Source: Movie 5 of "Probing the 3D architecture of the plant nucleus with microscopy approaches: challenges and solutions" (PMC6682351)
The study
A review of ways to image and measure plant nuclei in 3D. It includes a case study in which nuclei in living, growing Arabidopsis roots are followed over hours with a spinning disk confocal microscope. A program called TARDIS moves the stage during imaging to keep nuclei in view.

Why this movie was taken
Most likely as an example of this live tracking, in a root without heat stress; the file caption gives only the number, so this is not certain. The single grey channel shows a fluorescent chromatin reporter, probably H2B-RFP (a tagged histone). In such nuclei, dense heterochromatin objects, called chromocenters, stain more strongly than the rest. There is one panel. The image square sits on a larger black canvas and can change position on it, probably to compensate for stage repositioning. The printed clock, read as hours:minutes, runs from 00:00 to 04:30 in 28 frames, about 10 min apart. No scale bar is visible in the frames supplied.

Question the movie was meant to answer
Can individual nuclei be followed in a growing root, and do their shape, position and dense chromatin change over several hours?

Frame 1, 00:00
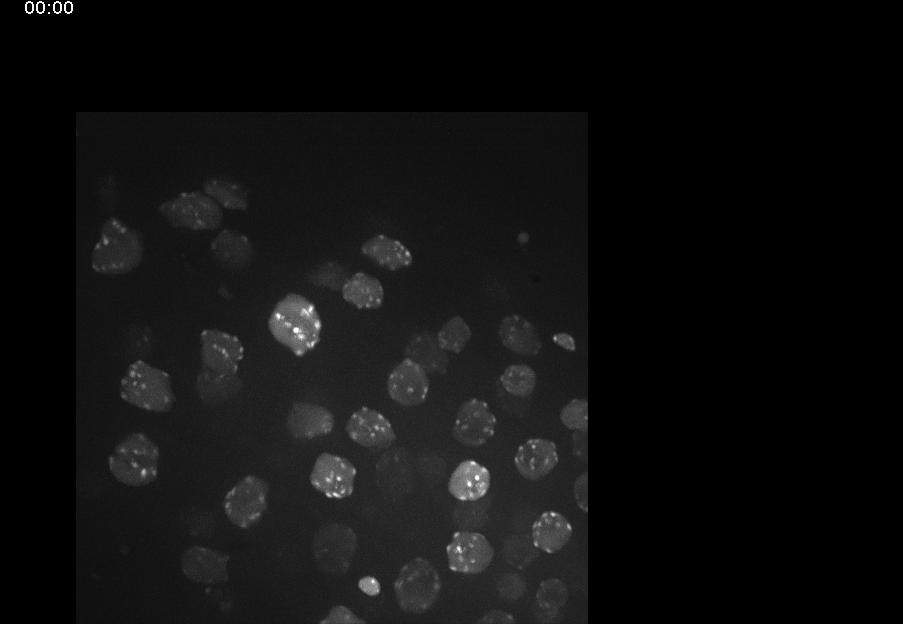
These are living cells of an Arabidopsis root, each seen only through its nucleus because the reporter, probably H2B-RFP, is built into nucleosomes and so tracks DNA density. Arabidopsis chromosomes, as known from other work, pack their pericentromeric repeats and often their silent rDNA into chromocenters, while gene-rich euchromatin fills the rest of the nucleus. As root cells leave the meristem they elongate and often endoreduplicate, and their nuclei can enlarge, change shape and be moved by the cytoskeleton. The experiment asks whether single nuclei can be followed through this growth, and whether their chromatin layout holds.

At the start nearly all nuclei are in interphase: they have smooth, filled outlines with discrete bright chromocenters, many along the nuclear edge, where they are commonly anchored, and no clear mitotic figures. Nuclei are rounder and closer together in one region, larger, more angular and sparser in another, which may reflect cells at different stages or in different tissue layers. One large nucleus is much brighter than its neighbours, from higher reporter level, more DNA or a better focal position; faint, blurred nuclei probably lie deeper. Two small, uniformly bright bodies could be compacted chromatin, in division or in dying cells, or simply small nuclei; later frames may tell.

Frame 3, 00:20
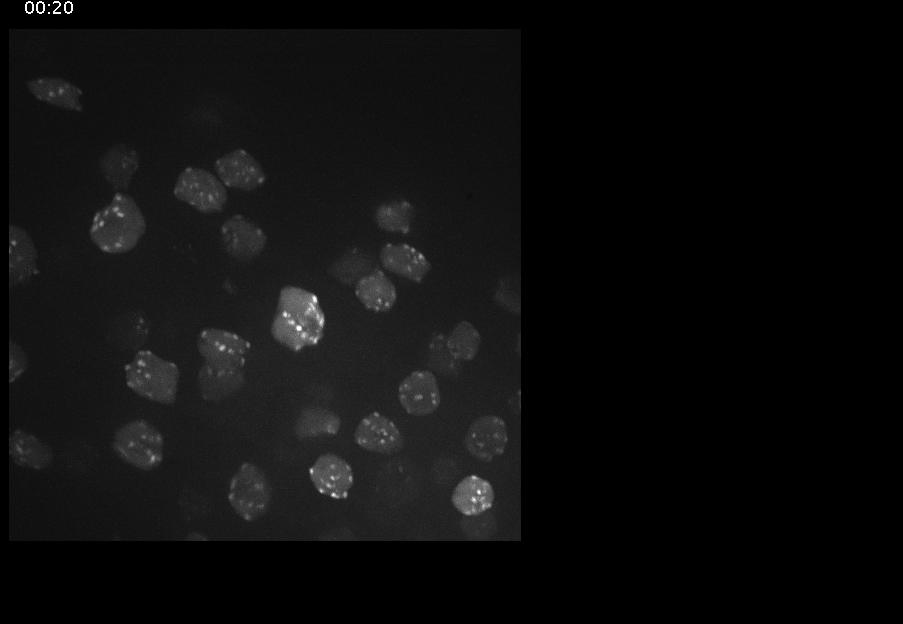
The root tissue begins to lengthen, and its cells stay in interphase while their nuclei are carried along; this movement outweighs any chromatin remodelling. From 00:00 to 00:10 the nuclei barely move relative to one another. By 00:20 their spacing has grown about 6% along one axis, running from the crowded, rounder nuclei to the sparser ones, with no measurable change across it, and the pattern has turned about 3° clockwise. One-way stretch suits elongating cells, and the turn would follow if files on one side advance faster or the root bends. The abrupt onset leaves a slip or tilt in the mount possible, and one nucleus newly visible above a familiar pair could reflect a change in depth.

Individual nuclei remain recognisable: the brightest keeps its chain of chromocenters although its outline becomes more angular, and a large neighbour keeps its row along one edge. Heterochromatin is thus broadly stable over 20 min, while small rearrangements of spots could be nuclear rotation or focus.

The two compact bodies were unchanged at 00:10, then left the imaged area, so their identity remains unresolved.

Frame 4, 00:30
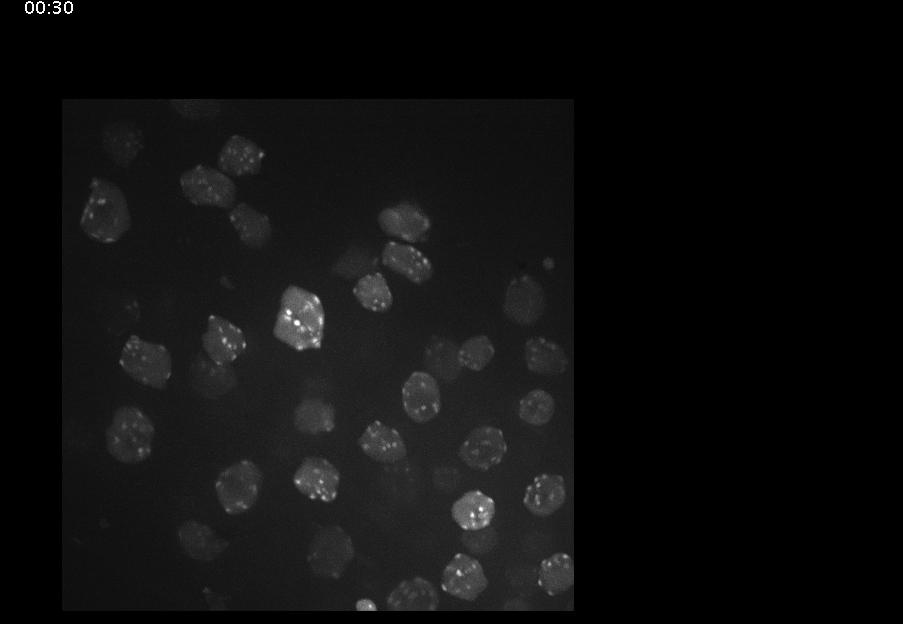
The root tissue keeps shifting while its cells stay in interphase: no nucleus shows mitotic condensation. The nuclei spread by a further 5% or so along one axis and turn about 3° clockwise again, but unevenly. Some pull apart, including the two chromocenter-rich nuclei below the brightest one, while the cluster above and to its right barely shifts. Such one-way spreading suits cell elongation, though tissue rolling or tilt could also contribute. The brightest nucleus looks like the pivot probably only because tracking holds it in place.

One nearby nucleus changes from nearly round to elongated, and another narrows. The cytoskeleton or cell growth could reshape them, but so could a different optical section. The brightest nucleus keeps its paired central chromocenters and edge spots, supporting stable heterochromatin over 30 min.

The repositioned field reveals more nuclei, not new divisions. A compact bright body at its lower edge may be one seen earlier, but its identity remains uncertain.

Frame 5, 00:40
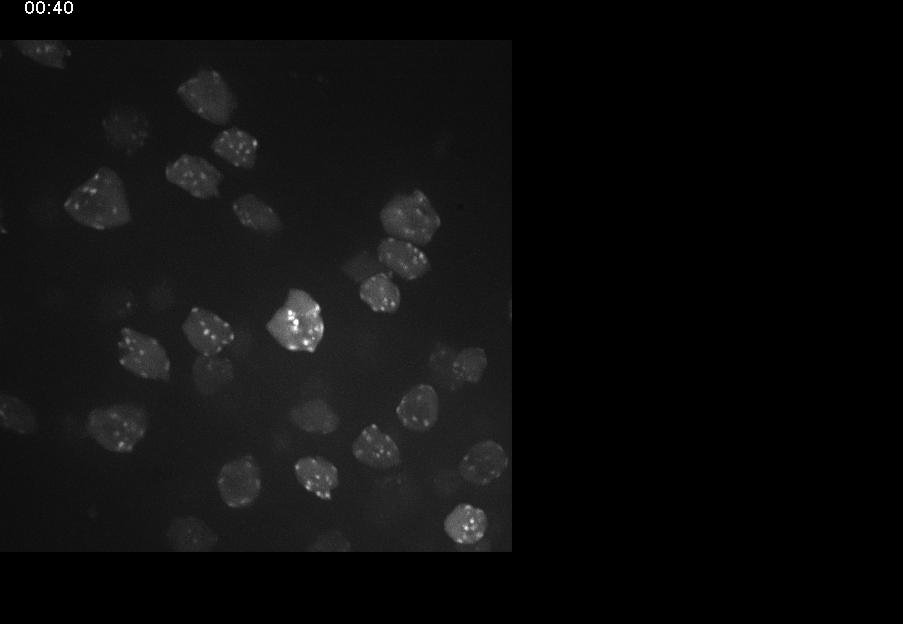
Nuclei in part of this root are being reshaped while their cells remain in interphase. The brightest nucleus now has pointed corners, a large neighbour farther out has gone from egg-shaped to nearly triangular, and one below it has a small protrusion with chromocenters clustered at the tip. Actin-myosin pulling, which moves and deforms plant nuclei in other work, probably contributes, as could cytoplasm squeezed by growing vacuoles. Several outlines also look sharper, so a shift in depth may account for some of the change. Not all nuclei respond alike: the rounder bright nucleus near the field's lower edge keeps its shape and paired central chromocenters.

Chromocenters remain discrete, but those in the middle of the brightest nucleus look closer together, through local movement, nuclear rotation or projection. The slight clockwise turn continues, unevenly, with the upper cluster again moving little. The compact body at the lower edge is now outside the field, so its identity stays open.

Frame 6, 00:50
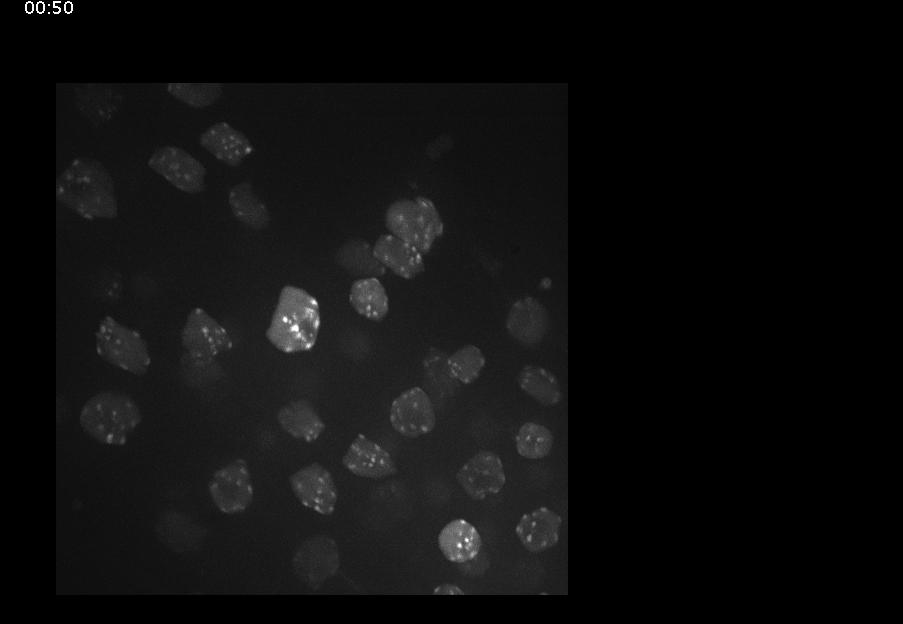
The root cells remain in interphase, and their nuclei change shape from one time point to the next without losing their chromocenters. The nucleus that carried a small protrusion at 00:40 is now larger and smooth-edged, with its chromocenters along the same side. A pull that relaxed could explain this, as could a different optical section, so the protrusion is weak evidence for sustained cytoskeletal force. The brightest nucleus loses its pointed corner and becomes blockier while its central chromocenters spread along a diagonal. The round bright nucleus farther down keeps its shape and central chromocenters.

The tissue now spreads more than it turns: nuclei above the brightest one drift up and outward, those below mostly move down, and the lowest nucleus of the upper cluster separates from its neighbour. Uneven cell elongation would do this, but depth clearly changes too, because a blurred nucleus below the brightest one now shows chromocenters. The cluster's top nucleus has a crease, either lobing or a second nucleus overlapping it. Nuclei newly seen at the field's edge were revealed by repositioning.

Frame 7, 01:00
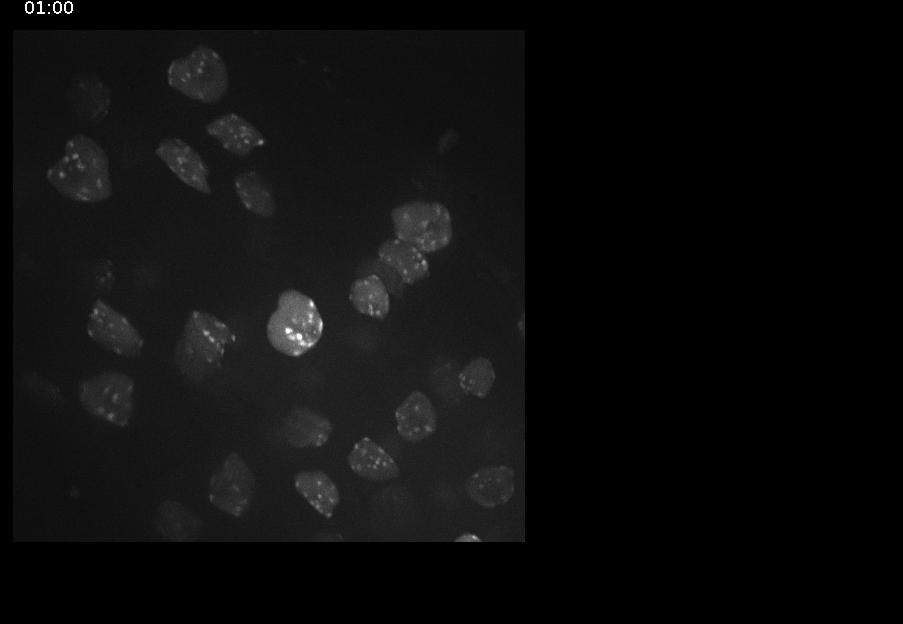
The root cells remain in interphase, and their nuclei are bent, narrowed or rounded one by one while the tissue lengthens by about another 5% and turns slightly clockwise. The brightest nucleus loses its blocky outline and becomes rounder below a shallow notch, while its brightest chromocenters now gather toward the lower edge. One nucleus above it narrows to a spindle about twice as long as wide and another below flattens along one side, yet a neighbour that was indented becomes a smooth oval. Such opposite changes argue against swelling or shrinkage of the whole tissue and suggest local forces, probably cytoskeletal or from vacuoles, with altered optical sections contributing.

Near the upper cluster, a blurred, probably deeper nucleus slides behind its sharper neighbours, moving farther than they do. Rolling of the root or tilt fits this better than motion in one plane, though that nucleus could be migrating. The top nucleus now has a single outline, making stable lobing less likely. Chromocenter patterns remain recognisable in several nuclei, so heterochromatin persists through these deformations.

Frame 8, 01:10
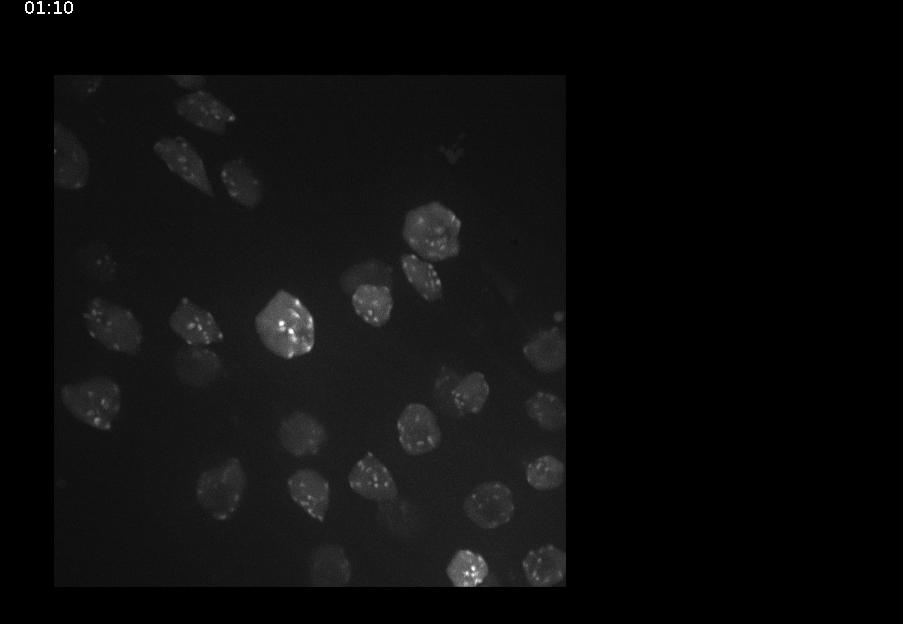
The root cells remain in interphase, and tissue displacement at different depths is now sorting nuclei that overlapped. The large, two-toned nucleus beside the brightest one at 01:00 proves to be two: a sharp one with chromocenters and a dim, blurred one that has slipped apart from it. No condensed chromosomes preceded this, and the dim body was already visible beneath, so parting of layers explains it better than division. In the upper cluster, the blurred nucleus that had slid behind its sharper neighbours comes back out on the side it came from, so its excursion was brief: the layers rocked, or this nucleus moved within its own cell and returned.

The right-hand nuclei mostly spread outward and down, while those to the left turn little, so the clockwise turn is not a uniform rotation.

The brightest nucleus regains an angular, pointed outline and its brightest chromocenters lie centrally again. Its rounding at 01:00 was therefore transient, through fluctuating local force, nuclear rotation or focus. The cluster's middle nucleus narrows, probably partly by turning edge-on, yet chromocenters remain discrete throughout.

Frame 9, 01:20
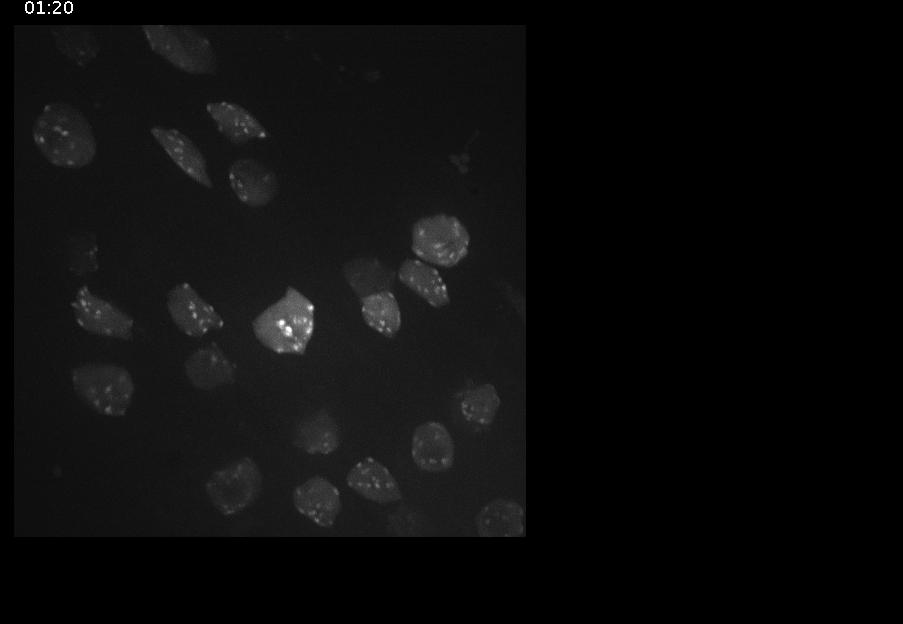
The root cells remain in interphase, and single nuclei are still being pulled into new shapes while their chromocenters stay discrete. The brightest nucleus draws out a sharper tip and a second corner, with an inward-curving edge between them, yet its central chromocenters and those along the opposite edge persist. Local tension, probably from actin-myosin, would explain concave sides better than swelling, though a new optical section could contribute. The cluster's middle nucleus broadens again, so its narrowing was reversible. The tapered nucleus below the brightest one becomes rounder, so neighbours again do not respond alike.

Movement is not one rotation: nuclei to the left mostly rise and those to the right sink, but several below shift rightward, against a clockwise turn. The blurred nucleus under the sharp left-hand one pulls farther away from it, which argues further against division there. In another pair, on the lower right, the opposite happens: the dim nucleus that showed beside a sharp one at 01:10 is almost lost behind it. Both fit layers sliding or tilting past each other. The nuclei missing at lower right were left outside the repositioned field.

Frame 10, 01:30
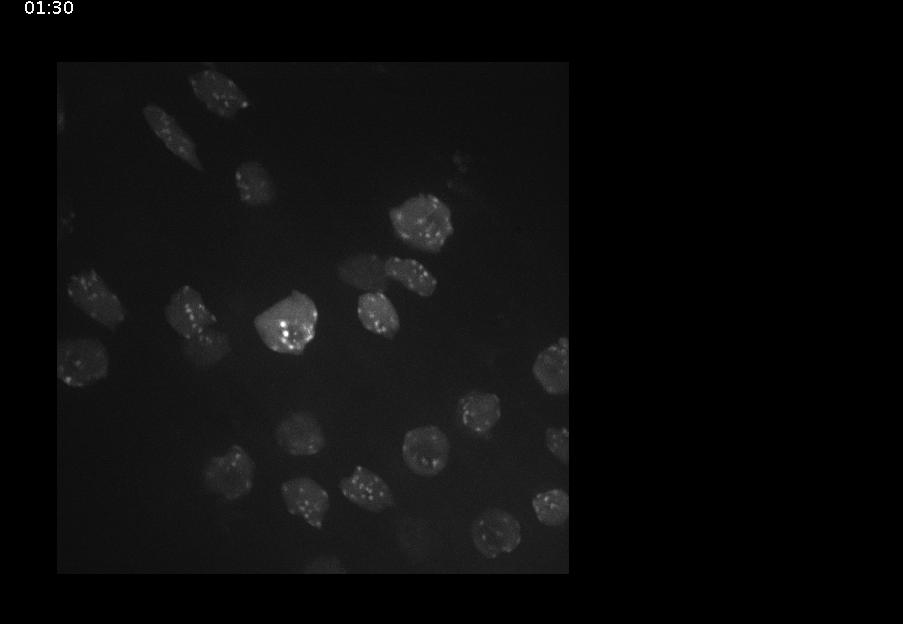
The root cells stay in interphase, and nuclei below the brightest one are being locally indented and drawn out. One gains a notch beside a projecting corner, and its neighbour becomes concave on one side and tapers to a tip. Both carry a chromocenter at the projection, as expected if peripheral heterochromatin follows the envelope when it is deformed. Cytoskeletal pulling or pressure from a vacuole could do this, though a new optical section could contribute. A nearby nucleus instead rounds up yet keeps chromocenters along its lower side. The brightest nucleus blunts its tip and loses its concave edge, so that tension was brief, if real; its paired central chromocenters persist.

The tissue goes on lengthening, by about 6% along the same axis, but the clockwise turn is no longer clear. The upper-right cluster shifts back toward the left and upward, and the blurred nucleus on the left slides under its sharp neighbour again. These reversals are local, so steady growth probably continues beneath some rocking or tilt. The nuclei newly seen at lower right were revealed by repositioning, not division.

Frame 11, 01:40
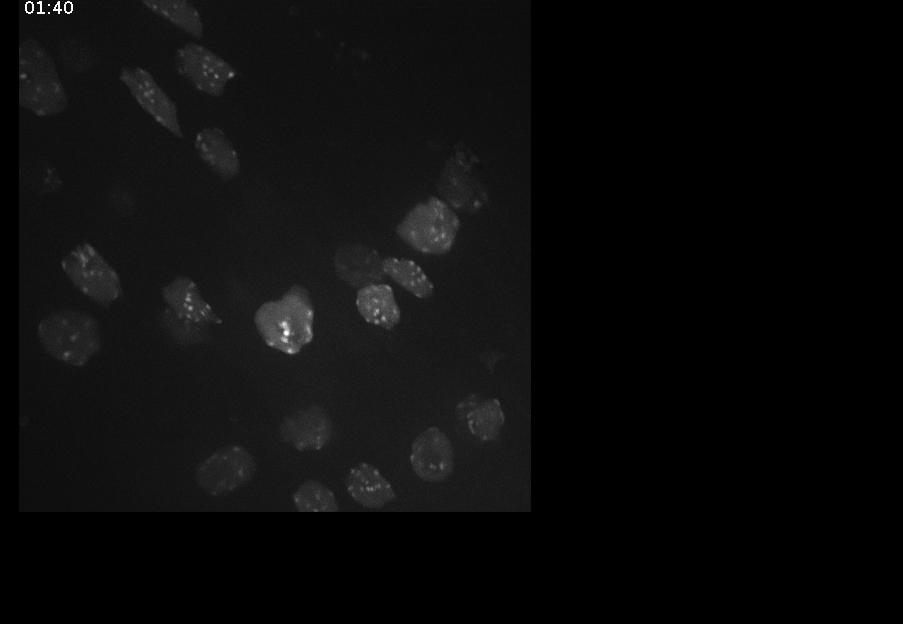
The root cells remain in interphase while the tissue stretches unevenly around the tracked nucleus: nuclei to the upper left move up and outward, those to the right edge slightly outward, and the nearest hardly move. Uneven elongation could do this, but depth also shifts, since a dim nucleus beside the cluster's top one emerges where only faint spots lay before. The blurred nucleus on the left slides further under its sharp partner, which fits rocking or tilt.

That partner now draws out a thin tail with a chromocenter at its tip, again suggesting that peripheral heterochromatin follows the envelope when it is pulled, probably by the cytoskeleton. The brightest nucleus becomes notched beside a dimmer lobe, either true lobing or a deeper part or neighbour showing through, and its central chromocenters look closer together. Below, the notched nucleus smooths out, so that indentation was brief, and a round one becomes egg-shaped but keeps its chromocenter pair.

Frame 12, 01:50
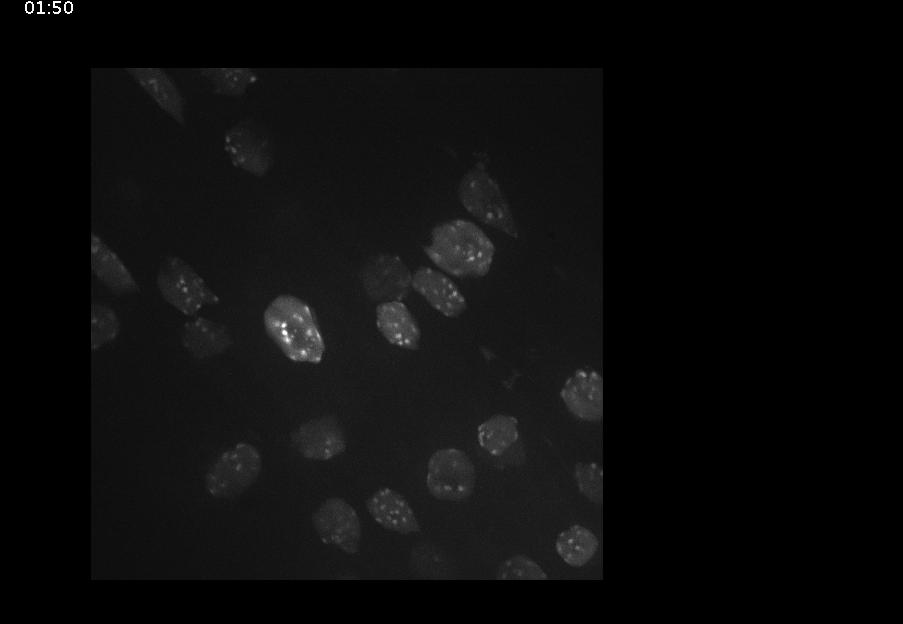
The root cells remain in interphase, and the tissue resumes its uneven clockwise turn while spreading. Relative to the brightest nucleus, upper nuclei move right, the left one rises and the upper-right cluster sinks outward, but nuclei below move down and right, which pure rotation would not produce. The blurred nucleus on the left separates again from its sharp partner and now shows chromocenters, so layers are shifting in depth as well, consistent with rocking or tilt. Nuclei newly seen at right were revealed by repositioning.

The brightest nucleus loses its notch and dim lobe and becomes a smooth, elongated oval, so stable lobing is unlikely. Its bright central chromocenters now spread along the long axis, through nuclear rotation, shape change or a new section. The sharp left-hand nucleus draws in its tail but keeps a chromocenter at the shortened tip, as a relaxing pull would leave it. The cluster's dim outer nucleus instead sharpens and tapers, probably partly through focus. Below, an egg-shaped nucleus becomes blockier yet keeps its chromocenters near the lower edge, so heterochromatin again outlasts changes in outline.

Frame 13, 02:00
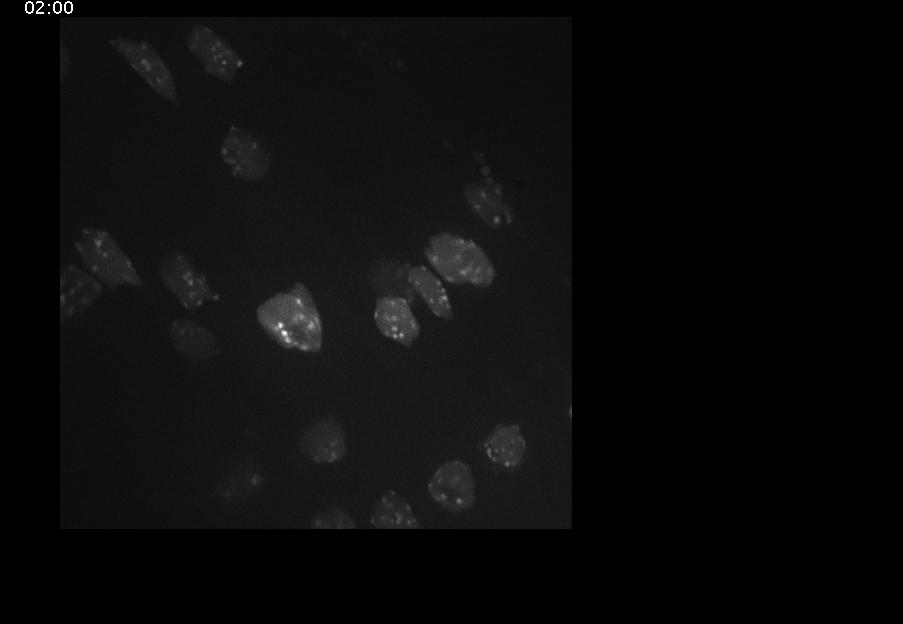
The root cells remain in interphase, and two neighbouring nuclei change in opposite directions. The brightest nucleus goes from smooth oval to nearly triangular, its brightest chromocenters now near one edge, while the upper cluster's large nucleus loses its indented outline and becomes a smooth, elongated oval. Local, reversible cytoskeletal or vacuolar forces would explain this better than tissue-wide swelling, though rotation or a new optical section could contribute. The middle nucleus narrows again. Farther down, one nucleus gains a slight corner but keeps its chromocenter pair.

The cluster's dim outer nucleus loses its tapered tip and shows a row of small round bodies at its upper end. A similar clump of small bodies lay there from about 01:10, before this nucleus came into view, so they are probably separate material at another depth. A nucleus breaking up, or chromocenters in a thin extension, is less likely.

Lower nuclei move farther from the brightest one, yet the upper-right cluster closes up, so the tissue is not simply expanding. A lower-left nucleus fades and the blurred left one loses its visible chromocenters, consistent with tilt or rocking in depth.

